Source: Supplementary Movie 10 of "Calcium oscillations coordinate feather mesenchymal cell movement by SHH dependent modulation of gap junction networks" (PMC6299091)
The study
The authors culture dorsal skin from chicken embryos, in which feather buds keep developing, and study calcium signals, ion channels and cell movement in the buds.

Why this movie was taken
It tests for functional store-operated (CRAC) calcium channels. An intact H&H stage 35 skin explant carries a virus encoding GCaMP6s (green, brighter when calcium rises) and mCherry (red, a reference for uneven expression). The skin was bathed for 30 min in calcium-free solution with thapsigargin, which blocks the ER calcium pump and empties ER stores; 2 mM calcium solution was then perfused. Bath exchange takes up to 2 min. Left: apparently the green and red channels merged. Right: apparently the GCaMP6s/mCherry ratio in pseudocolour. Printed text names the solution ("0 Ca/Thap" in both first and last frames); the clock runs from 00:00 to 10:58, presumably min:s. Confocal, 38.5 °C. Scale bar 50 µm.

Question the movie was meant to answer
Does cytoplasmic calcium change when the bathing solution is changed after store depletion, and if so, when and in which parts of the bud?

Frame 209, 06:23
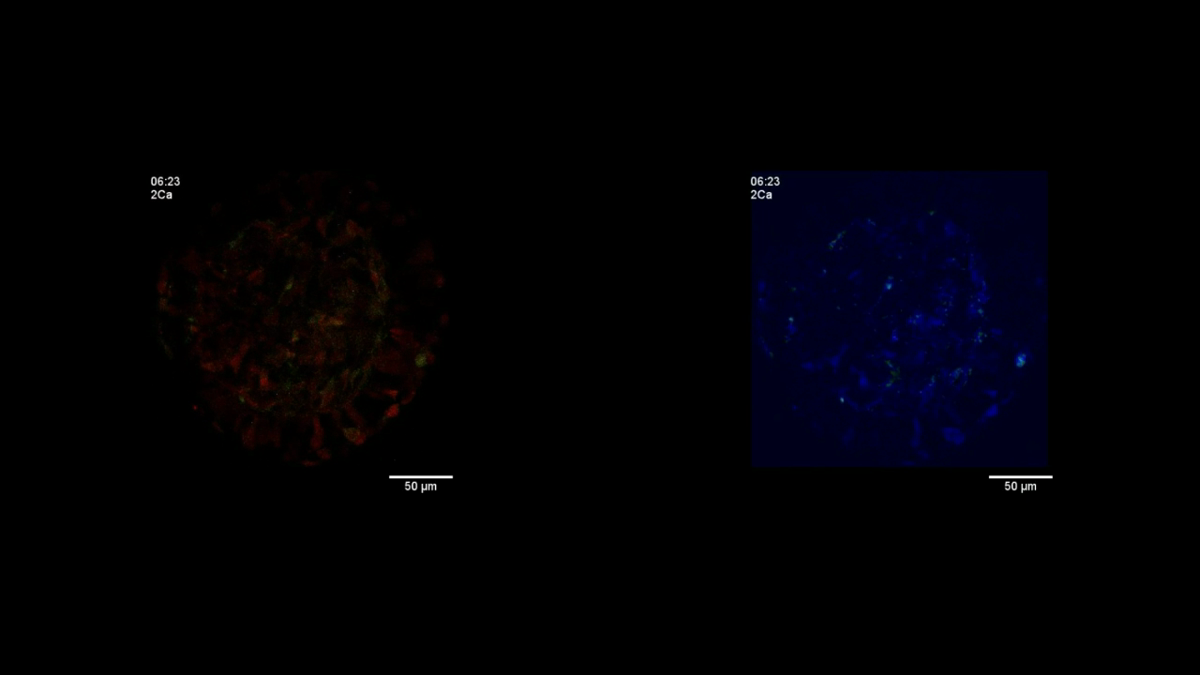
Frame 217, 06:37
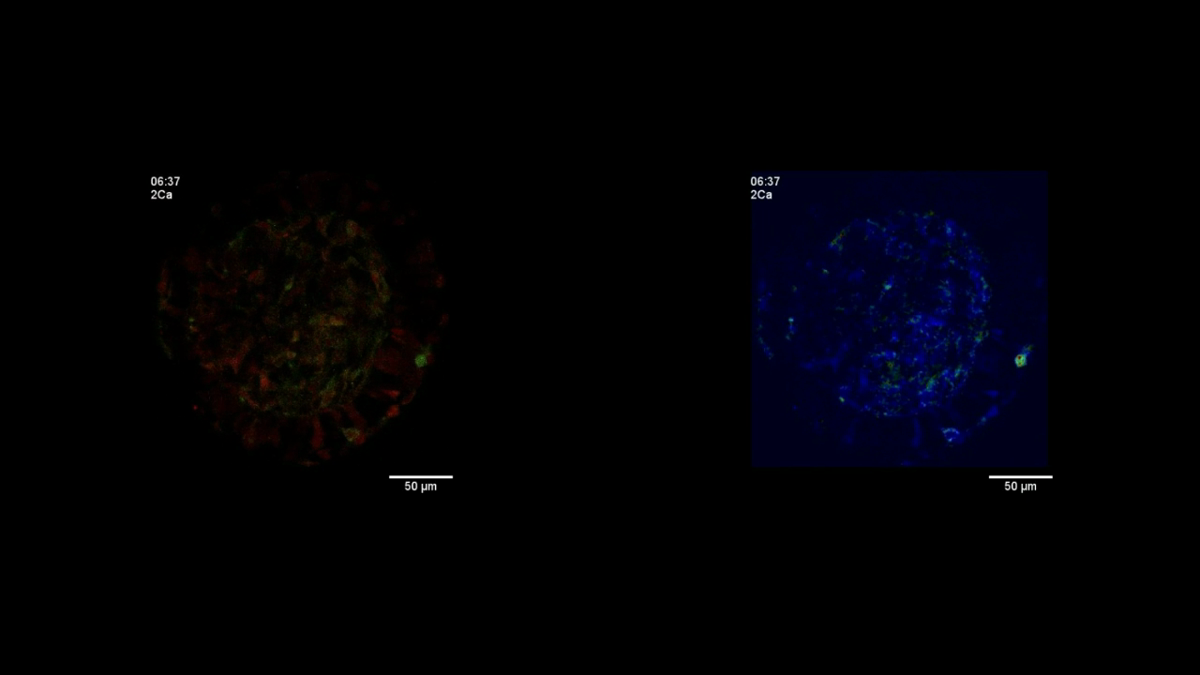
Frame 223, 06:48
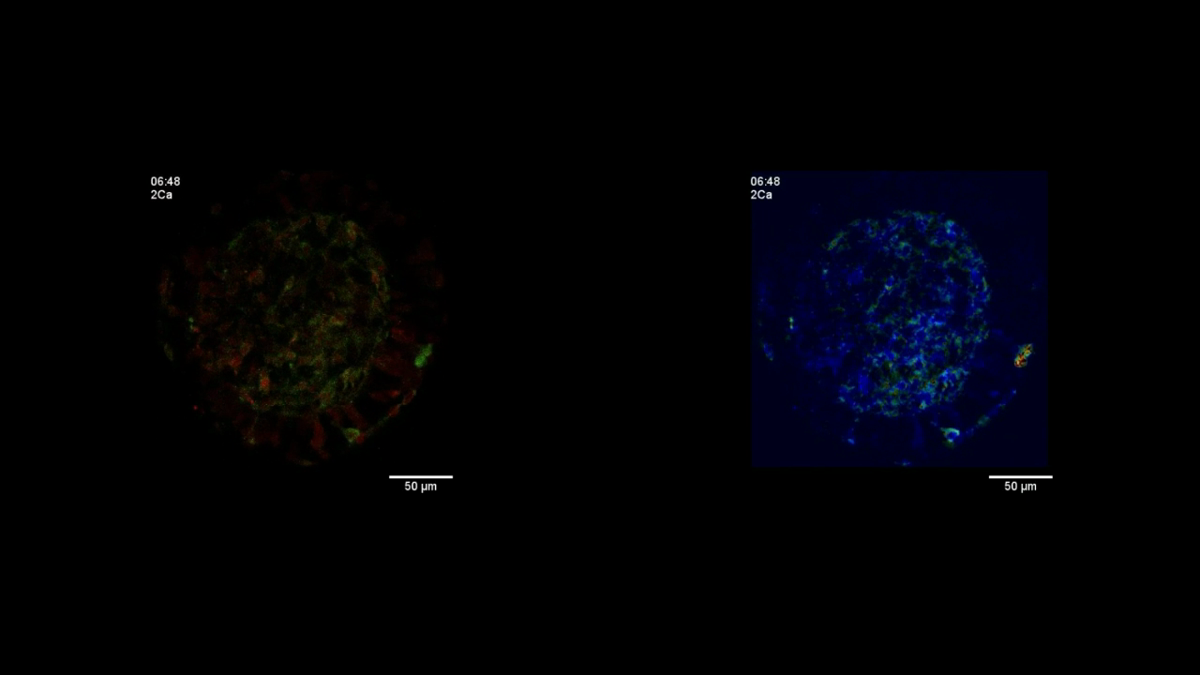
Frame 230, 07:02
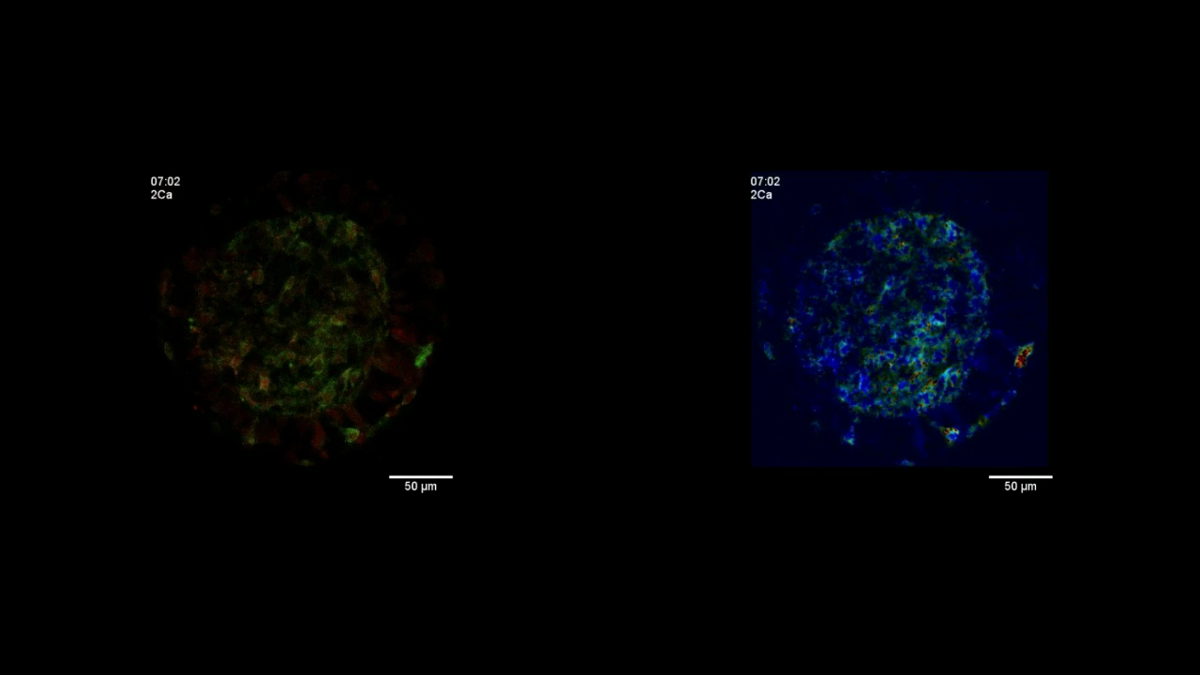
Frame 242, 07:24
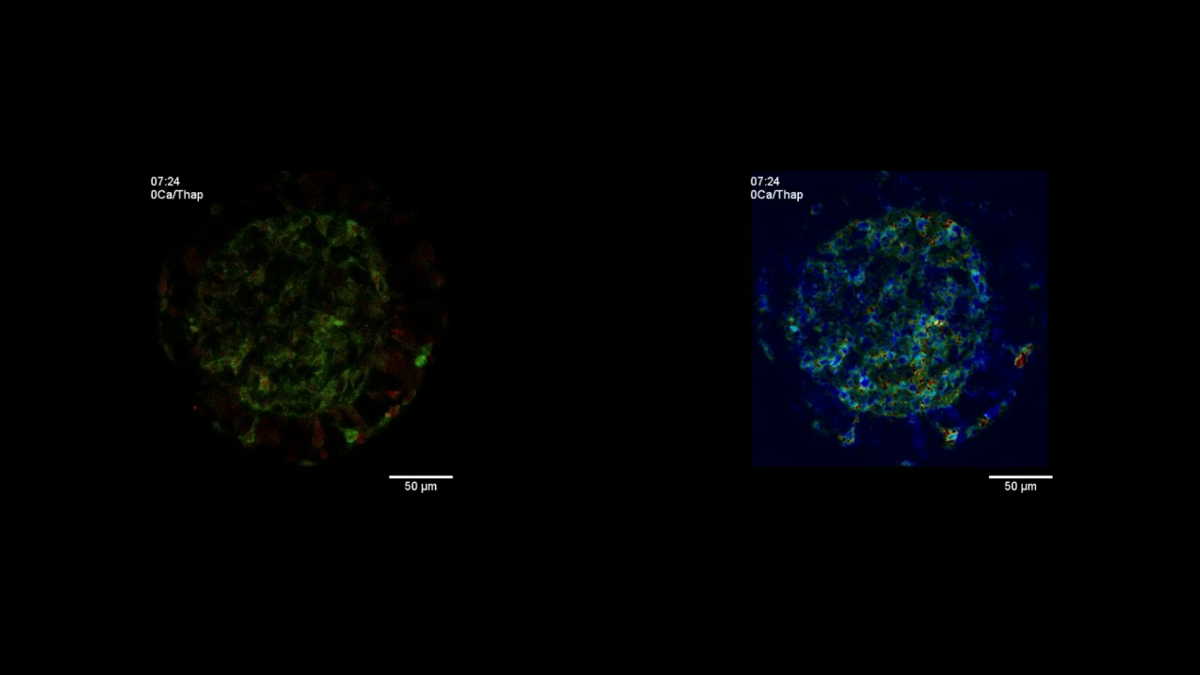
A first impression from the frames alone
The side that loads first also clears last. Seen: one side leads the rise, holds slightly higher ratios at the plateau, begins falling later and ends with more than a third of its GCaMP6s rise, compared with about a fifth on the other side. Inference: faster access alone should normally bring faster washout, so a fixed regional difference in entry or export is more likely and may follow the bud's anterior-posterior axis, which cannot be read here. Sensor saturation on the leading side would exaggerate the late fall.

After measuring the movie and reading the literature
Feather-bud side loading calcium first clears last
In the one chick feather bud filmed, the right side filled with calcium about ten seconds before the left and emptied about half a minute later, and roughly two-thirds of that delay is what a steadily higher signal on the right, read through a near-saturating sensor, would produce.

First, the limits: this is 1 of 1 bud, orientation unlabelled, one sensor, one plane. Tests with reversed flow, oriented replicates or a low-affinity sensor cannot be run here, and the leads-and-clears-last pattern appears in 0 of 4 other movies measured.

What is seen is solid. When calcium is returned to this store-depleted bud, the right half reaches half its GCaMP6s rise at 412 s and the left at 422 s. On washout the order inverts: the left falls to half at 596 s, the right at 629 s, and at the end the right keeps 0.34 of its rise against 0.20. The ratio agrees. The gradient runs across 166 tiles (rho 0.72 for half-fall), while red fades equally and drift is under a pixel.

The reader argued that quick access should mean quick washout, so a fixed regional difference in entry or export is likelier. That direction holds: shifting or scaling one side onto the other fails. But lead and lag are largely one fact. If the right always sits higher on the same time course and the sensor compresses, it crosses any fraction of peak earlier going up and later coming down. A static map fitted on the rise alone predicts 73% of the green lag (44-100%) and 67% of the ratio lag (40-86%). The test fails where it should, in KCl Movies 3 and 4, and GCaMP6s binds at 110 nM (PMC5138832).

It does not predict everything. The ratio keeps about 14 s of unexplained lag, the reverse mapping recovers only 55%, and within each half the prediction does not rank tiles (rho 0.05 and 0.10). A real, smaller difference in removal or persistence of entry on the right remains possible.

Other movies give mixed support. The right clears last in KCl Movies 3 and 4, not in stage-matched Movie 5; under BTP2 the left leads and starts to fall first, as access would predict.

Why the right sits higher is untested. The paper usually draws posterior on the right and reports STIM1 resembling posterior-distal Connexin-43, so more store-operated entry is a natural guess; but a tilted section would look alike, and red expression here does not show the anterior bias the authors often saw. Fig. 2i plots a single whole-bud trace, though its 400 s image shows the uneven start. What is left as new is modest: an unreported regional order of rise and fall, mostly ordinary once the sensor is considered.

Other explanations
1. A real kinetic difference, slower calcium removal (or longer-lasting entry) on the right, added to the gain. Probability about 0.35 that it contributes measurably. For: ratio residual with interval above zero, hysteresis. Against: green residual interval reaches zero; sign of late decay rates depends on assumed Fmax, right faster at x1.02 and x1.2, slower at x2 and x5; one bud. It is the main cause: about 0.2.
2. Unequal bath access alone. About 0.08. Against: first reached should be first washed. BTP2 Movie 11 goes that way: left 50% rise frame 231 and fall to 80% at 295, right 279 and no fall. Access may still add to the 10 s lead.
3. Oblique section, right half shallower or more distal. About 0.2 as the source of the difference; not testable in one plane.
4. Anterior-posterior identity as the source. About 0.35. For: the paper draws posterior on the right (Figs 1, 5) and STIM1 resembles Connexin-43, posterior-distal before elongation. Against: no orientation label; Movie 5, same stage and mounting, has no right lag; in this bud mCherry is not higher on the left (11.6 vs 13.0), unlike the anterior bias the authors often saw; at H&H 35 the Connexin-43 zone has expanded.
5. Bleaching, focus, drift or display clipping. About 0.03.
(3 and 4 are sources for the gain, not exclusive of it.)

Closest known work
Nearest: PMC6299091 (opened, source). Same bud and film; posterior KCl influx, posterior-distal STIM1, heterogeneous CRAC. Left as new: the side-to-side order of rise and fall after calcium re-addition in one bud, and that most of the second follows from the first.
PMC5138832 (opened): GCaMP6s Kd 110 nM, expected mostly saturated at 0.4-0.8 uM calcium; slow high-affinity probes distort time courses. Same principle, different system.
PMC8214094 (opened): calcium channels and feather orientation; no regional store-operated kinetics in the passages read.
PMC13197774 (abstract opening only): larger signals after store-operated entry from slower clearance, in knockout cells.

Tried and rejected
Drift, focus, bleaching, clipping: rejected. Pure scaling or shift: rejected. Gain map as the complete explanation: rejected for the ratio. Gain map at the scale of tiles within halves: no support; peak ratio also uncorrelated within halves. Late decay after inverse Hill: inconclusive. Free-Fmax green fit ran to infinity, so Fmax and absolute gain are not identified. Movie 2: crude regions, not used. Six searches found no regional store-operated kinetics in feather buds.

